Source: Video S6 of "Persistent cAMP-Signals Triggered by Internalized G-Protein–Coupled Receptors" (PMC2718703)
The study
The authors use fluorescent reporters, labelled ligand and microscopy to ask where in thyroid cells, and for how long, the receptor for thyroid-stimulating hormone (TSH) signals to cAMP.

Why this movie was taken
It is part of the work locating adenylyl cyclases, the enzymes that make cAMP, relative to TSH. Live primary mouse thyroid cells were given 3 µg/ml TSH-Alexa594 (fluorescent TSH, used as a marker of its receptor) for 20 min, then stained for 10 min with BODIPY-forskolin, a fluorescent forskolin analog that labels adenylyl cyclases. Mouse genotype is not stated for this movie. Single two-colour panel; red is probably TSH-Alexa594 and green BODIPY-forskolin, with yellow where they overlap, but the caption does not give the colours. TIRF microscope set to a high penetration depth, so it shows structures in the cytoplasm close to the plasma membrane. 16 frames, 10 s apart, about 2.5 min. No clock or scale bar.

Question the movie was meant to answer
Where are the TSH and adenylyl cyclase labels relative to each other in living cells, and do the labelled structures change over time?

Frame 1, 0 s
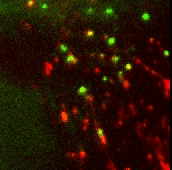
Thyroid cells sense TSH through a Gs-coupled receptor, which activates adenylyl cyclase, a membrane-spanning enzyme that makes cAMP to drive hormone production and growth. In the classical view this happens at the plasma membrane, and endocytosis ends it. The cell can only keep signalling from inside if internalised receptor meets Gs and cyclase on the same membranes, and that is what the two labels probe: TSH-Alexa594 follows ligand and probably its receptor, while BODIPY-forskolin binds cyclase.

About half an hour after TSH was added, the cell appears to have taken up much of its ligand, which sits in discrete spots, short rods and a few thin, aligned strands, probably vesicles and tubules, although some could still be at the surface. Forskolin label concentrates in fewer, rounder compartments. Some contain both labels; several others lie directly against a TSH-positive structure, and one sits partway along a TSH-bearing rod. Many TSH structures carry no detectable forskolin label, and some forskolin-rich bodies little TSH, so the two populations overlap only partly. The diffuse forskolin haze may be dye in deeper, out-of-focus cytoplasm. BODIPY-forskolin is lipophilic, so some round bodies could be lipid-rich stores. Overlap at this resolution shows proximity, not cAMP production.

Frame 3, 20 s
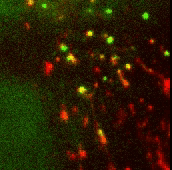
Over these 20 s most large compartments keep their places while small TSH carriers move among them, as expected if the larger endosomes are tethered or only jiggle and the smaller carriers travel. A small TSH-positive spot absent at first appears just beyond the bend of the thin TSH strand, then moves farther from it. It may have budded from the strand, or simply entered the illuminated layer.

The forskolin-rich body beside that strand gains TSH signal within 10 s and keeps it, while its forskolin signal barely falls. Ligand may have been delivered by fusion or contact, or a TSH vesicle may have slid over or under it. Two paired bodies nearby gain TSH in the same step, whereas more distant bodies hardly change, so a small local shift in depth is also possible. At the tip of the short TSH rod, forskolin label gives way to mostly TSH signal, so associations can also loosen, although bleaching or a focus shift could contribute.

The diffuse forskolin haze nearly doubles in its brightest area. Its grain grows only as more light would predict, which favours continuing dye entry or redistribution over display scaling; it need not mean more cyclase.

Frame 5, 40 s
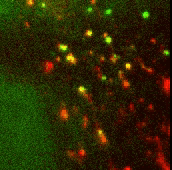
A small TSH carrier makes directed contact with a forskolin-labelled compartment. The spot that appeared near the strand's bend keeps moving the same way, and by 40 s it lies against a small forskolin-rich spot and lines up with a dim TSH patch as one short rod. Steady travel over 20 s suggests motor transport along a cytoskeletal track; the labels stay side by side, so this shows contact, not fusion.

A second TSH-positive extension rises from the bend at 30 s but is gone by 40 s, leaving a short tail on the forskolin-rich body. This favours the strand as a source of carriers, though budding is not resolved. Its thin lower stretch fades, and the long strand elsewhere loses its visible link to the large TSH body, through scission, retraction or leaving the illuminated layer.

Two neighbouring paired compartments overlap more. At the short rod's tip the TSH signal recedes while forskolin signal goes on weakening, so the tip's changing balance reflects TSH-bearing membrane coming and going more than cyclase-labelled membrane returning.

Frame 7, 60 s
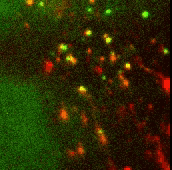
The TSH carrier's meeting with the small forskolin-labelled spot proves brief. By 50 s its TSH signal has drawn back, and by 60 s it forms a compact patch with a clear gap from the forskolin spot, which stayed put. The carrier has probably coalesced with, or come to overlap, the dim TSH patch behind it, with no sign of fusion with the forskolin compartment.

The long TSH strand regains a faint link to the large TSH body at 50 s and a continuous one by 60 s. A lasting scission at 40 s now looks unlikely: the tubule probably thinned or left the illuminated layer, though rejoining is possible.

New extensions form elsewhere. One forskolin-rich body grows a TSH-positive tail that by 60 s almost reaches a separate TSH spot below it. On another TSH body, a small forskolin-labelled element shifts toward one edge, facing a neighbouring forskolin-rich body that is itself gaining TSH signal. Two paired compartments that overlapped at 40 s show more separate labels, and the thick tail thins to a faint line toward the forskolin-bearing rod, perhaps a stretched tubule. Colocalisation is therefore dynamic, although some bodies stay double-labelled throughout.

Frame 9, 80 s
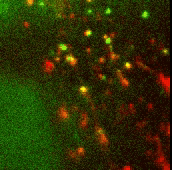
The small TSH carrier meets the same forskolin-labelled spot a second time. At 70 s the compact TSH patch loosens and a spot emerges on its near side, almost reaching the forskolin spot; by 80 s it lies against it, leaving a dim remnant behind. The forskolin spot has stayed put, so the TSH-bearing membrane makes the approach. Repeated visits suggest back-and-forth transport or transient tethering, and the carrier probably never merged irreversibly with the patch. The labels remain side by side, so this is again contact without evidence of fusion.

Forskolin-labelled membrane also travels. The small element that had moved to the edge of a TSH body leaves it at 70 s and by 80 s nears the neighbouring forskolin-rich body, with a faint forskolin-positive thread still trailing back across the gap. A tubule extending, or a vesicle moving along the same path, would look like this; both ends also carry TSH.

The thin tail of the double-labelled body, shortened at 70 s, reaches toward the forskolin-bearing rod again by 80 s, favouring a persistent tubule wavering through the illuminated layer. Most larger bodies hold position.

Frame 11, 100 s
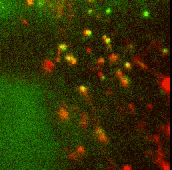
Forskolin-labelled membrane is rearranged along the short TSH rod. A small forskolin-rich spot marks one tip at 90 s; by 100 s it is weaker and the tip mostly TSH-positive, while a broader forskolin-rich body appears against the thicker opposite end. One element may have run along the rod, or the second body may have arrived separately or entered the illuminated layer; 10 s sampling cannot separate these.

The forskolin-labelled element that crossed from the TSH body stays beside the neighbouring forskolin-rich body as a short stub, while the thread behind it has largely gone by 90 s. The membrane therefore appears to have docked there after its bridge withdrew or thinned, though fusion is not resolved. The forskolin-rich body gains TSH signal over the same interval, probably because TSH-bearing membrane joins or overlaps it.

Elsewhere, the TSH-positive tail between a forskolin-rich body and the TSH spot below it strengthens into its most continuous strand so far at 100 s, as a filled tubule or aligned carriers would. The repeatedly visiting TSH carrier stays beside its forskolin spot through 100 s, so this contact outlasts the first, still without merging. Most larger compartments remain in place.

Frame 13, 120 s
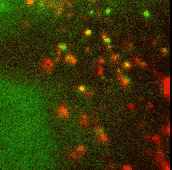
The TSH carrier pulls away from its forskolin-labelled spot again. They still touch at 110 s, but by 120 s its TSH signal and the dim patch behind it form one compact body, as at 60 s, leaving only a faint forskolin spot where the contact was. Repeated approach and withdrawal without lasting label mixing fits a transient tether or back-and-forth transport better than fusion. The spot may have dimmed through dye loss, bleaching or a shift out of the illuminated layer.

The forskolin-rich body against the thick end of the short TSH rod stays there, while a small forskolin spot is again distinct at the opposite tip at 120 s. Two separate elements therefore fit better than one that ran along the rod.

The double-labelled body in mid-field becomes compact with closer label overlap, while its TSH tail shortens and a dim patch lies beyond a gap at 120 s. That could be scission, but this tail has faded and returned before.

The TSH strand joining the forskolin-rich body to the spot below persists, yet the body itself loses TSH overlap, with TSH now along its flank. Its earlier gain was therefore probably apposition. Several other double-labelled bodies shift toward TSH, so forskolin bleaching may contribute.

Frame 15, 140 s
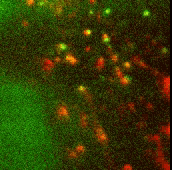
The compact TSH body, carrier and patch together, moves farther from the forskolin-labelled spot and joins a second TSH spot that had stood apart until now. The two draw closer at 130 s and form one elongated body by 140 s, leaving the forskolin spot faint across a clear gap. Fusion would look like this, but so would stacking of two vesicles below the resolution limit.

A TSH-positive strand also reaches at 140 s from another TSH body toward the forskolin-labelled stub docked beside its neighbour, along the path the stub had taken, as a tubule refilling would do. The forskolin-rich body against the short TSH rod stays in contact with it.

The mid-field double-labelled body extends its TSH tail again, a short stub at 130 s and a curved strand by 140 s. The gap at 120 s was therefore probably a thinned or out-of-layer tubule, not scission.

Other contacts loosen. The strand from the forskolin-rich body to the TSH spot below disappears by 140 s, leaving that spot isolated, while one double-labelled body resolves into adjoining TSH and forskolin parts. Near the cell's TSH-rich side, another body loses TSH but keeps faint forskolin signal, which forskolin bleaching cannot explain.

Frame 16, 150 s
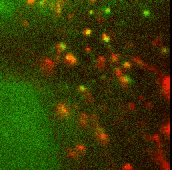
The cell re-forms a TSH connection that had seemed lost. TSH returns along the flank of the forskolin-rich body and extends as a faint strand toward the TSH spot below, isolated at 140 s. The earlier disappearance was therefore probably a thinned or out-of-layer tubule rather than lasting separation, although aligned vesicles remain possible. The TSH still lies beside the forskolin label, favouring apposition over mixing.

The mid-field body keeps its TSH tail, now dimmer and broader, while its head shifts toward forskolin. Several other double-labelled bodies shift the same way. Most TSH-bearing bodies dim together in this step while most forskolin signals hold, so a shared loss of TSH signal, through bleaching or a slight focus change, probably explains more of this than membrane exchange.

The recently joined TSH body stays elongated but dims. The forskolin-rich body at the thick end of the short TSH rod has now stayed there for 50 s, adjoining rather than blending with it, so this association is steadier than the carrier's visits. Most large compartments remain in place. Cyclase label thus stays near internalised TSH on persistent compartments while connections fluctuate, close enough for signalling from internal membranes without demonstrating cAMP production there.

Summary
The TSH receptor activates adenylyl cyclase through Gs. Internalised receptor could continue making cAMP only where it meets Gs and active cyclase. At 0 s, TSH, probably still marking its receptor, occupies spots, rods and thin strands. Forskolin label concentrates in fewer, rounder bodies, some double-labelled and others touching TSH structures.

Most larger compartments hold position through 150 s while membrane between them rearranges. A small TSH carrier appears by 10–20 s and reaches a forskolin-labelled spot at 40 s. It withdraws by 60 s, touches again at about 80–110 s, withdraws at 120 s and, with its neighbouring patch, joins a second TSH spot by 140 s. A forskolin-labelled element leaves a TSH body and docks beside a forskolin-rich body over 50–90 s. Another forskolin-rich body appears against a TSH rod at 100 s and stays. TSH tails and strands fade and return, suggesting flexible tubules rather than repeated scission. Forskolin label weakens in most bodies while its diffuse signal about triples, and many TSH bodies also dim, so label balance partly reflects dye behaviour and focus.

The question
The movie answers this partly. At 0 s the labels overlap in some compartments and adjoin in others, while many structures carry mainly one. Double-labelled or paired bodies remain visible at 40, 80, 120 and 150 s, so proximity persists in the living cell. The structures also change: 40–60 s and 80–120 s show contact and withdrawal, 50–90 s shows forskolin-labelled membrane moving between bodies, and 100–150 s shows a new lasting apposition. Diffraction-limited overlap cannot show that receptor and cyclase share a membrane, nor that TSH is still receptor-bound. BODIPY-forskolin may also mark lipid, and no cAMP was measured, so signalling from internal membranes is compatible but unproven.

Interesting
1. The TSH carrier visits the same forskolin-labelled spot twice (40 and 80–110 s). This could reflect a membrane contact or a shared cytoskeletal track. I am confident of the repeated approach, less so of a single carrier or specific tethering. Faster imaging with nocodazole, and comparison with randomised tracks, would test this.

2. TSH tails and strands repeatedly fade and return (40–60, 120–150 s). They may sort receptor toward recycling or carry it back to the trans-Golgi network; later work in primary thyroid cells found about 60% of internalised TSH there by 30 min, with Gs activated in a retromer-coated compartment on the way (PMC5585343). I am moderately sure of persistent tubules, unsure of their identity here. Retromer, trans-Golgi, Rab4 or Rab11 markers with volumetric super-resolution imaging could test this.

3. The TSH-rich side carries little punctate forskolin label throughout, while forskolin-rich bodies cluster elsewhere. Ligand-bearing compartments may differ in cyclase content or isoform: AC9, which moves to endosomes on Gs activation in other cells, responds weakly to forskolin (PMC7332294), so the probe might miss it. I am confident of the pattern in this field, but unsure of its cause; uneven depth or dye access could contribute. Tagged cyclases and receptor, endosome markers, and excess unlabelled forskolin would help.

